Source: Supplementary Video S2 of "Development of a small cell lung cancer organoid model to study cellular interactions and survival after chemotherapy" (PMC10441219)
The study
The authors build a 3D culture model of human small cell lung cancer (SCLC). Collagen- and dopamine-functionalized alginate microbeads (average diameter about 100 µm) serve as a scaffold imitating lung alveolar architecture. Primary adult lung fibroblasts from a healthy donor coat the beads first, then SCLC cells are added, at an initial fibroblast to SCLC ratio of 4:1.

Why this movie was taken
It is part of the basic description of the co-culture model. It is a single-panel, greyscale brightfield recording of live co-culture containing the H526 SCLC line, fibroblasts and microbeads. No fluorescent marker is shown, so the two cell types are not distinguished by colour. No drug treatment is mentioned for this movie. Culture age, frame interval, total duration and scale are not stated, and no clock or scale bar is visible in the supplied frames.

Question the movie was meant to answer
What do the cells around the microbeads do over the recording, and where in the field?

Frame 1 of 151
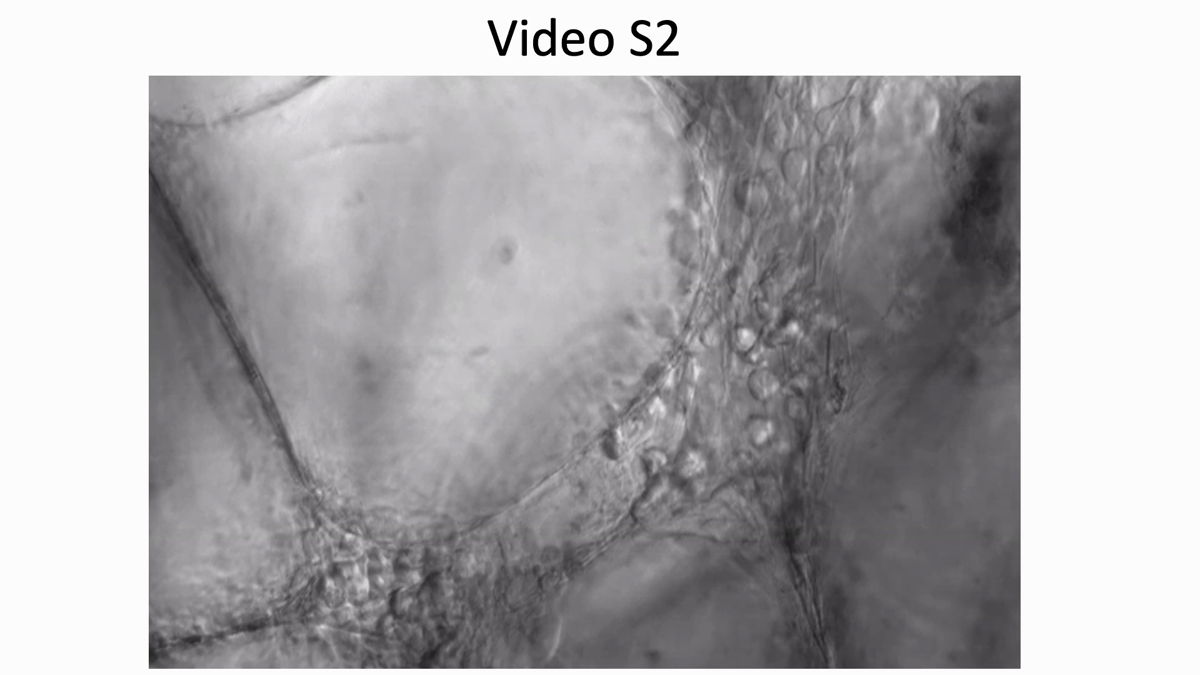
This co-culture packs human lung fibroblasts and H526 small cell lung cancer cells around alginate microbeads that stand in for alveolar air spaces. Alginate itself offers cells little to grip, so the collagen and dopamine coating supplies the adhesion. Fibroblasts typically bind collagen through integrins, spread, pull on it and deposit matrix, while H526 cells in ordinary culture stay rounded and grow as loosely floating clusters. The fibroblasts should therefore provide a framework in which tumour cells can lodge, and the recording asks whether cells there move, change shape, divide or die.

The co-culture is already organised as a tissue between beads. The smooth, largely cell-free expanses are beads, and cells crowd the gaps where several beads meet. Slender, aligned cells or fibres, probably fibroblasts and their matrix, follow the large bead's rim and form a taut-looking cord along its opposite side, suggesting tension. Rounded cells sit among these strands, singly and in groups, and a second compact cluster fills another junction. Many are probably H526, but dividing, detached or dying fibroblasts also round up, so shape alone cannot settle identity. Blurred cells overlying the bead's edge show that the coating continues out of focus. Motility cannot yet be judged.

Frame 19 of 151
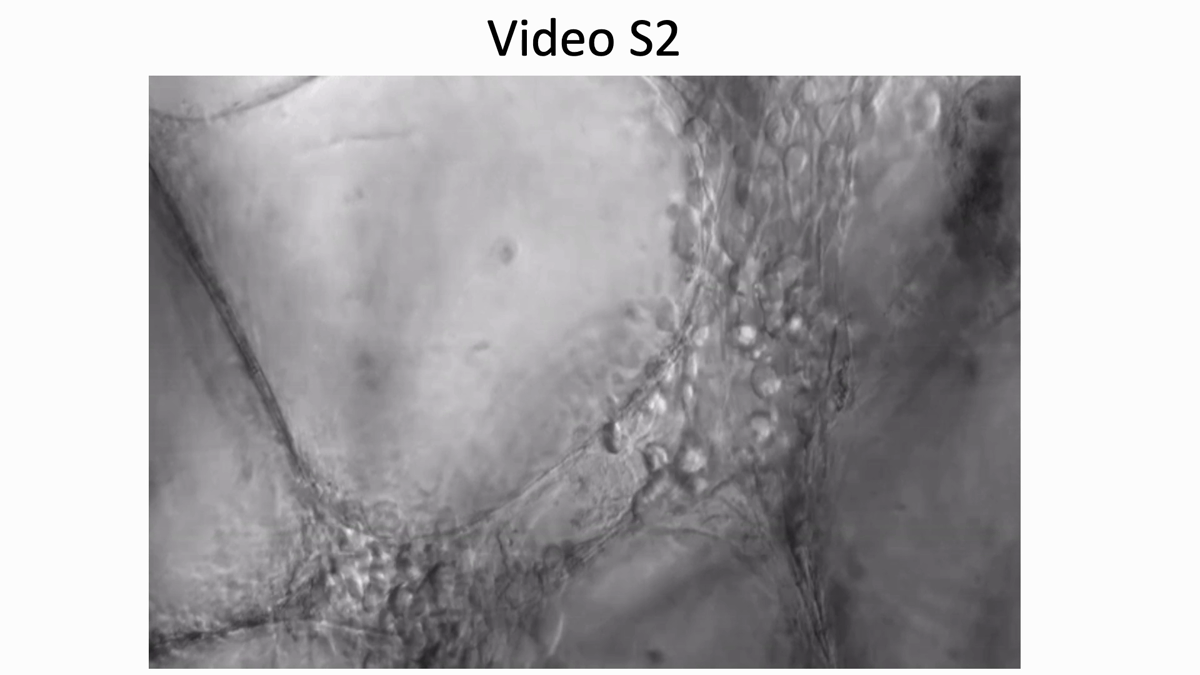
The cells between the beads are reshaping and jostling locally while the scaffold keeps its form. The clearest change is in the junction beside the large bead. Just above the pair of bright rounded cells, a tangle of narrow, angular outlines gives way to broader, rounder ones. Individual cells in the packed corridor above and in the second cluster also shift slightly relative to their neighbours. The whole specimen drifts together by roughly a seventh of a cell diameter, so that shared movement should not be read as migration.

The bright rounded cells keep nearly the same places relative to their surroundings, so they seem held by neighbours or matrix rather than floating freely. Active actin- and myosin-driven protrusion and contraction, probably from fibroblasts pushing past or pulling on lodged tumour cells, would explain this patchy remodelling. Cells sliding through the focal plane could mimic some of the rounding. The bead rim and long cord follow the common drift without bending, so any tension there is probably close to balanced. No division or death is evident, and without a time scale speed cannot be given.

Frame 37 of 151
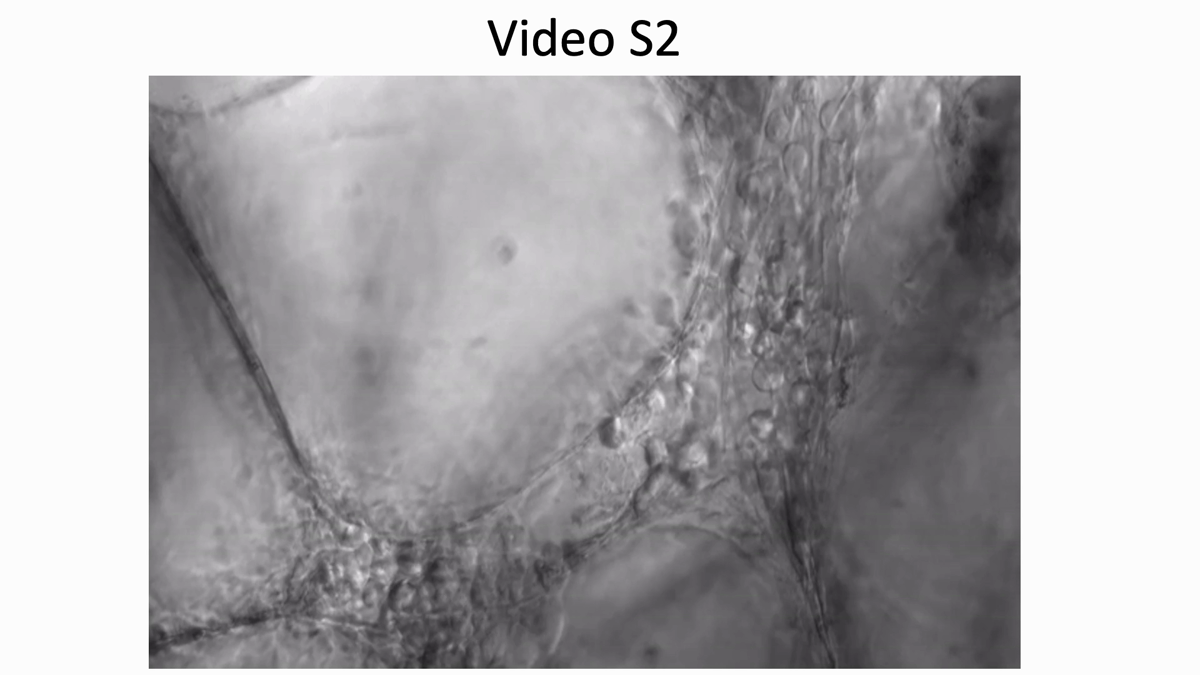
The tumour-stroma junction keeps remodelling cell by cell while its anchors hold. One of the two bright rounded cells beside the large bead gradually loses its even, round outline and becomes smaller and more angular, with darker-edged neighbours crowding around it. It stays close to its original place, so it is probably being squeezed or changing its own cortical tension rather than migrating away. A cell slipping partly under another would look similar, and no separating daughters or fragments indicate division or death.

By contrast, the dark rounded cell on the bead's rim and the thin, veil-like bridge to the neighbouring bead barely move, consistent with firm attachment to coating or matrix.

Late in the interval, long strands and more cell outlines appear through the corridor, and the second cluster changes too. Such a nearly simultaneous change suggests a small focal or depth shift, so I would not read those strands as newly made fibres or newly arrived cells.

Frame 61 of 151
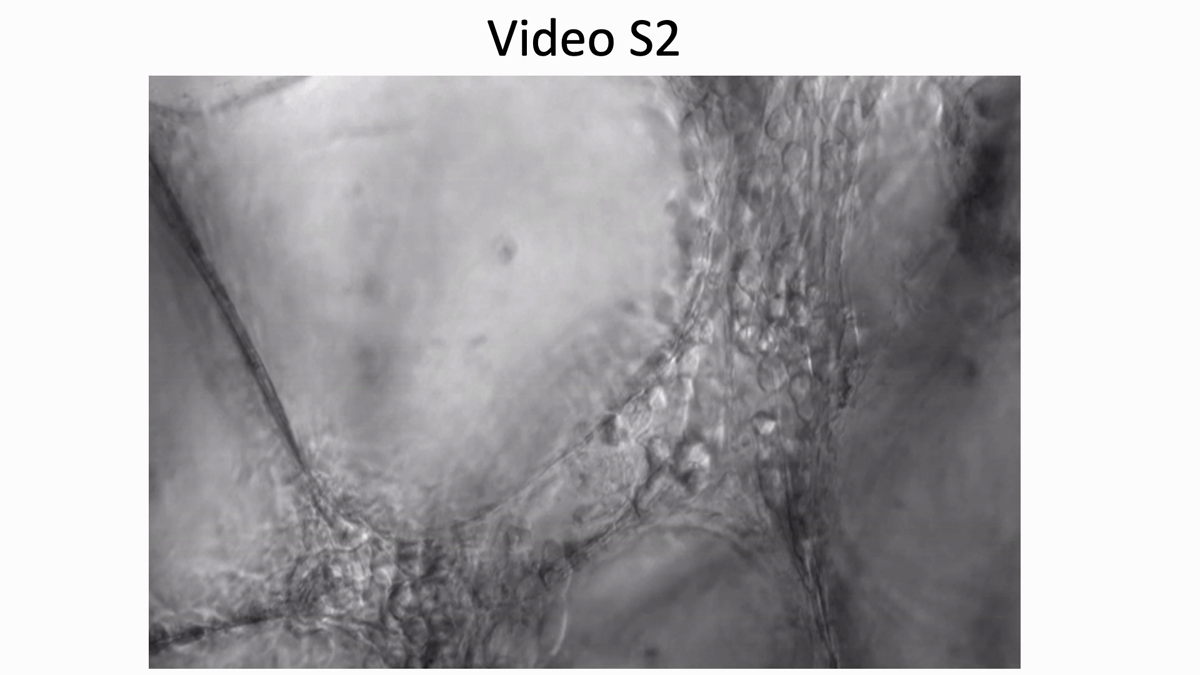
The packed cells keep changing shape and contacts without leaving their niche, so the junction behaves as a confined but active tissue. Midway along the corridor, the intensely bright spot in the compact group fades early on. Several clearer rounded outlines then emerge around it and remain, while the larger rounded cells just below hold nearly the same places. Neighbours are probably sliding over one another and adjusting their cortical tension; partial movement through the focal plane could add to the effect.

The dark rounded cell on the large bead's rim loses much of its contrast but keeps its place on the rim. It may be flattening or tilting, so its stable position should not be taken as inactivity. The second cluster also reorganises its internal outlines as its outer anchorage holds. Cells along the upper rim sharpen slightly while part of the lower rim softens, so some change is probably focal.

The tissue is not pulling the beads together. The corridor, from the large bead's rim to its opposite margin, has slowly become about 6% wider than at the start. Crowded cells may be wedging the beads apart, though a slow change of depth through rounded beads would look similar. The cord and bridge remain, with no clear division or death.

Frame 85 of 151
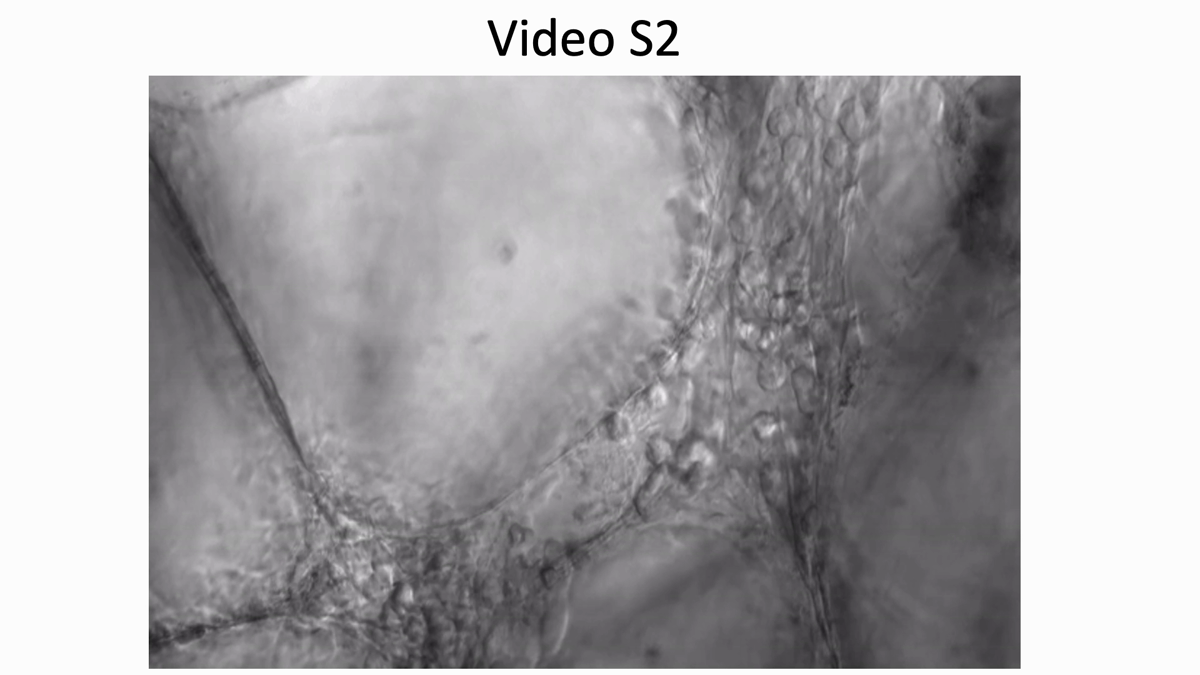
The cells keep remodelling in place, in both the corridor and the second cluster. In the second cluster, at the foot of the long cord, the swirl of curved outlines breaks up into a different packing, while a small dark-edged rounded cell becomes distinct on the side facing the corridor. Cells there are probably exchanging neighbours under fibroblast traction, though some may simply be rising into the focal plane. Part of the large bead's lower rim, soft earlier, is crisp again, which supports a focal contribution.

The corridor changes as much. In its compact group, small rounded cells rearrange around a dark contact that changes from a cross-like shape to flatter streaks, while the larger cells below shift only slightly. Near its upper far margin, a broad, textured profile becomes a compact, smooth-edged round cell. It may be rounding up, or coming into focus; no split follows within this interval. The isolated bright cell lower down broadens and becomes rounder while staying bright, which looks more like relaxation or tilting than death, since it neither blebs nor fragments.

The cord holds, and the corridor is now about 7% wider than at the start, so these forces still show no sign of drawing the scaffold together. No division is evident.

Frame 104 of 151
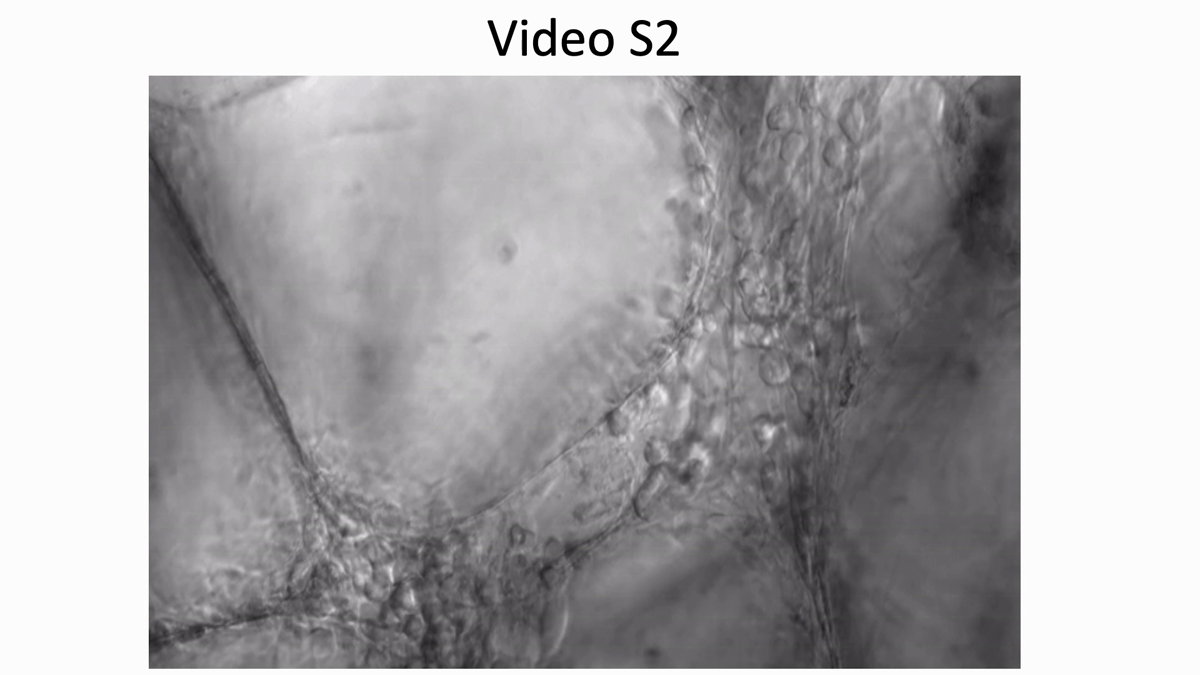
The compact group midway along the corridor gathers into one coherent clump, the clearest sign so far of local cell assembly. Its dark, streak-like contacts give way to a knot of closely packed outlines, and a smooth, rounded boundary a little over two cell diameters long now encloses an upper oval and the smaller cells below it. The large round cell just beneath keeps its place. H526 cells characteristically cluster in culture, so cell-cell adhesion combined with squeezing by surrounding fibroblasts could produce this, although cell identity is unproven and overlapping cells moving into focus could exaggerate it.

Nearer the large bead's lower rim, the bright cell remains curved around its dark neighbour, which becomes a more compact, rounded body. The isolated bright cell, which had broadened, contracts into an angular shape, so its earlier change was not lasting spreading. Both stay in place, consistent with changing cortical tension or pressure from neighbours. Several rounded outlines also sharpen in the second cluster and on the upper rim, probably partly through focus. The cord holds, with no clear division or death.

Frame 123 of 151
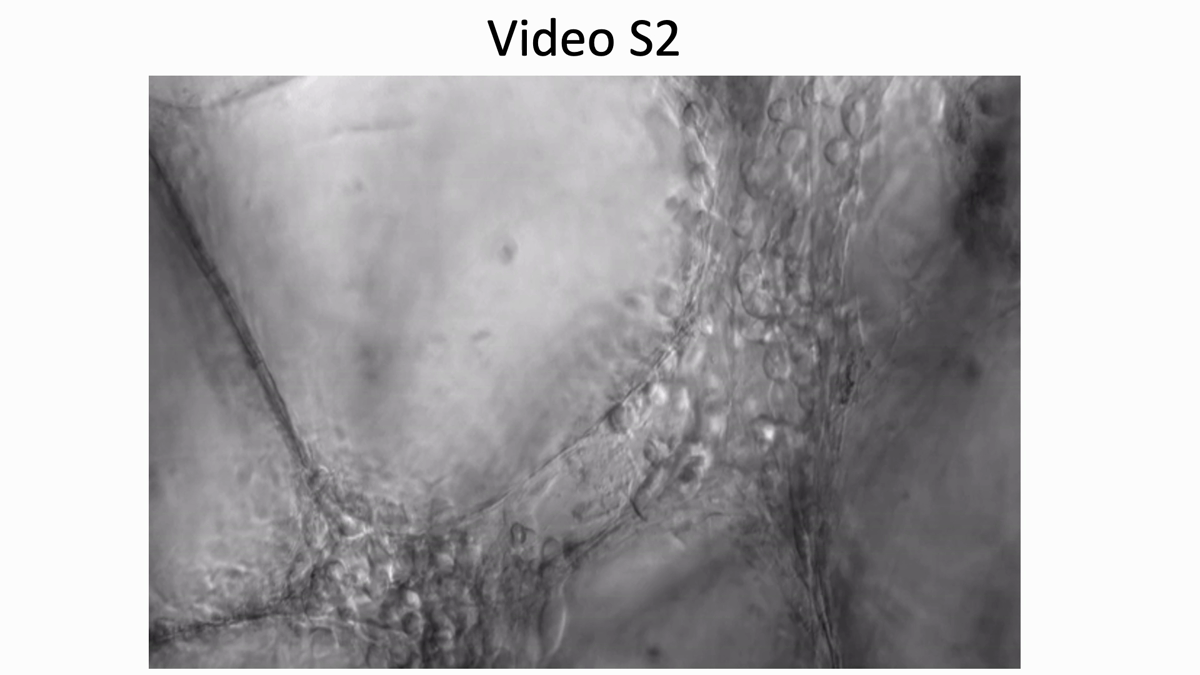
The compact group midway along the corridor stays together as a single clump while its cells repack inside it. Its smooth outer boundary keeps nearly the same size, and the fine, irregular contacts inside give way to longer, smoother lines that fan out from a central point, like a rosette of a few wedge-shaped cells. The large round cell just below narrows into an oval without leaving its place. Shifting cell-cell adhesion within the clump, with pressure from neighbours on the cell below, could produce both changes; a cell rotating or overlapping another would look similar.

Late in the interval the large bead's rim sharpens while fine corridor detail softens, so a small depth shift probably exaggerates the smoothness inside the clump. The isolated bright cell shrinks to a smaller, brighter profile, which fits further rounding or partial movement out of focus; without blebs or fragments I would not call it death. The dark cell on the large bead's rim regains a clear, rounded outline at the same site, supporting earlier tilting or flattening rather than detachment. The cord holds, while the corridor is now about 8% wider than at the start.

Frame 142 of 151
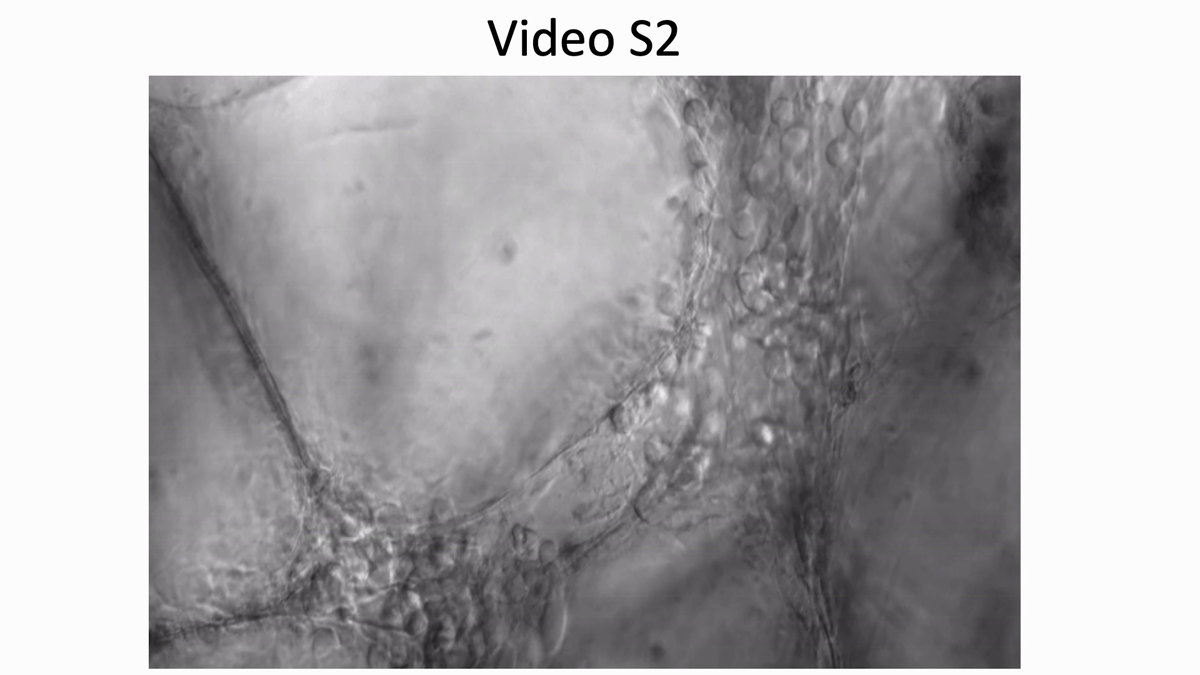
The compact group midway along the corridor persists as a rounded, rosette-like clump, with its outer boundary in place and at most slightly smaller. Inside it, a dark spot appears near the centre of the radiating lines early on and then remains, so the cells are still adjusting their contacts within a clump that neither disperses nor clearly condenses. The cell just below, recently squeezed into an oval, becomes rounder again at the same site, which supports reversible deformation by its neighbours. Shifting cell-cell adhesion and actomyosin contraction probably drive these changes, although a small change in focal depth could add to them.

Near the large bead's lower rim, the dark-centred cell beside the bright ones loses some of its dark interior and merges visually with its neighbours, probably by tilting or being overlapped. A clearer rounded outline in the upper corridor may simply have entered focus. The isolated bright cell stays intact and the cord holds, with no clear division or death. The corridor remains wider than at the start, by about 9%.

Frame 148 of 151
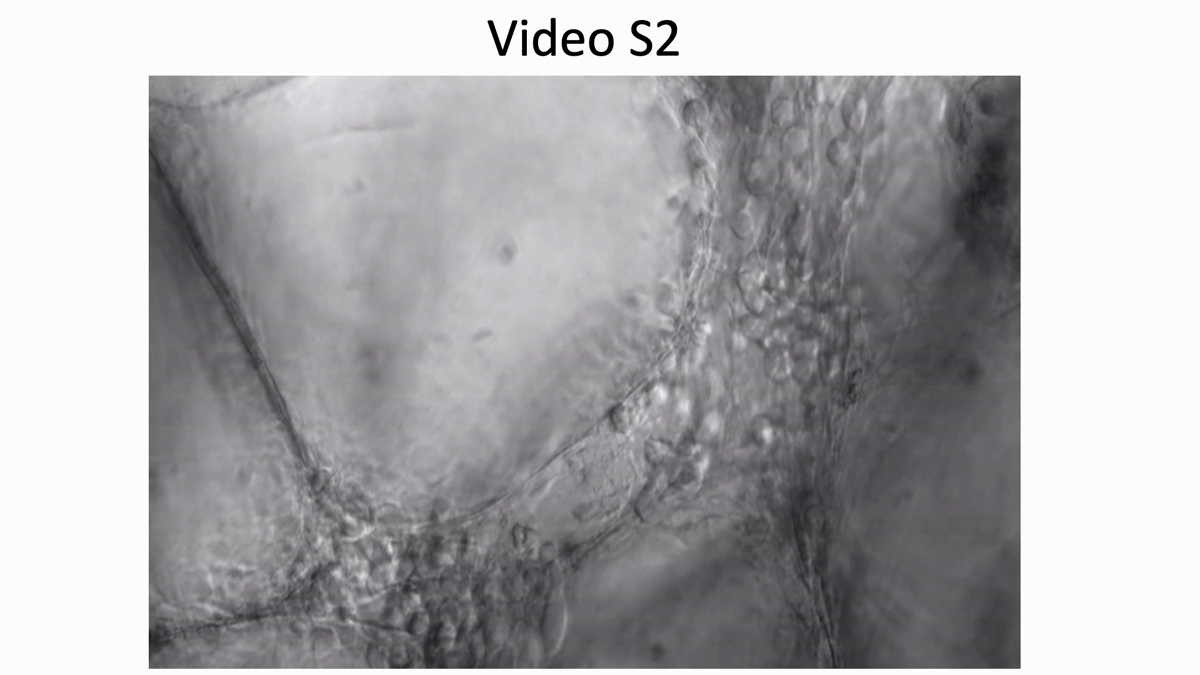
The cells go on changing shape inside a persistent framework, right to the end of the recording. At the corridor end of the veil-like bridge, a rounded cell looks angular and dark-edged in the last image, without having left its site. A neighbour or the attached matrix may be pulling on it, or its own cortex contracting; tilting or overlap would look similar. Because this comes in one step between two images, whether the new shape lasts cannot be known.

The isolated bright cell dims in the same step, leaving only a small bright core within a broader outline. It broadened and shrank earlier too, so this could be rounding and relaxing, or movement through focus; one image gives no evidence of progressive death.

The compact group keeps its rounded boundary, and the cell just below shows brighter internal edges. The bridge and cord hold, and the gaps between the large bead and its neighbours remain about a tenth wider than at the start. Activity therefore stays concentrated in the cell-filled junctions, as local rearrangement with slight widening of the gaps and no clear directed migration of single cells.

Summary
Collagen- and dopamine-coated beads give cells a surface to grip. Fibroblasts probably supply strands and traction, while rounded cells, many probably H526, lodge in the gaps between beads. This arrangement exists by frame 1, and the movie shows its upkeep rather than its assembly. By frames 19 to 37, cells beside the large bead shift and change shape locally. Between frames 61 and 85, the second cluster, at the foot of the long cord, and the corridor repack to a similar degree. The corridor's compact group gathers within one rounded boundary by frame 104. It keeps that boundary to the end, while its inside becomes rosette-like by 123. A cell below it becomes oval and then rounder, which suggests changing pressure or cortical tension, although focal changes contribute. Cells at the bead rim largely keep their sites and the cord stays straight. The gaps between the large bead and its neighbours slowly widen by about a tenth, so no scaffold contraction is evident. The whole specimen also drifts together by nearly half a cell diameter. No division or death is clear. The 151 frames contain only 25 distinct images at an unknown interval, so rates cannot be given and fast events could be missed.

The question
The movie answers partly. Cells mainly jostle, deform and repack in the cell-filled junctions: along the corridor beside the large bead and in the second cluster at the cord's foot. Frames 1, 37, 85, 123 and 148 show this, with frames 85 to 104 showing the corridor group gather into a lasting clump. Cells on the bead's rim mostly stay in place while changing shape or contrast, and bead interiors remain largely cell-free in this plane. Beyond the shared drift and the slow widening of the gaps, I saw no sustained directed migration. Without cell labels, a time scale or depth information, the movie cannot say which cell type moves, how fast, or whether cell number changes.

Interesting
First, the corridor group's persistent rounded boundary with a rearranging inside could be a small tumour-cell spheroid forming in a confined niche. Confidence is moderate for the lasting clump, low for its identity, since overlapping cells or one large cell could look alike. Labelled nuclei and membranes tracked in 3D would test it.

Second, the long cord stays straight while nearby cells rearrange, so fibroblasts or matrix may bear steady tension between beads. Confidence is high for its stability, low for tension. Laser cutting should make it recoil if taut; collagen and actin staining would show its composition.

Third, the corridor and the bridged gap each widen steadily by about a tenth, most clearly between frames 1 and 85 in the corridor. Growing or crowding cells may push the beads apart; elsewhere, tumour pressure is inferred from how growing spheroids deform alginate capsules (PMC8274916). Confidence is high for the widening in this plane, low for its cause, because slow depth drift, bead swelling or bead rolling could also produce it. Z-stacks of the bead surfaces, with EdU labelling and a cell-free bead control, would separate these explanations.

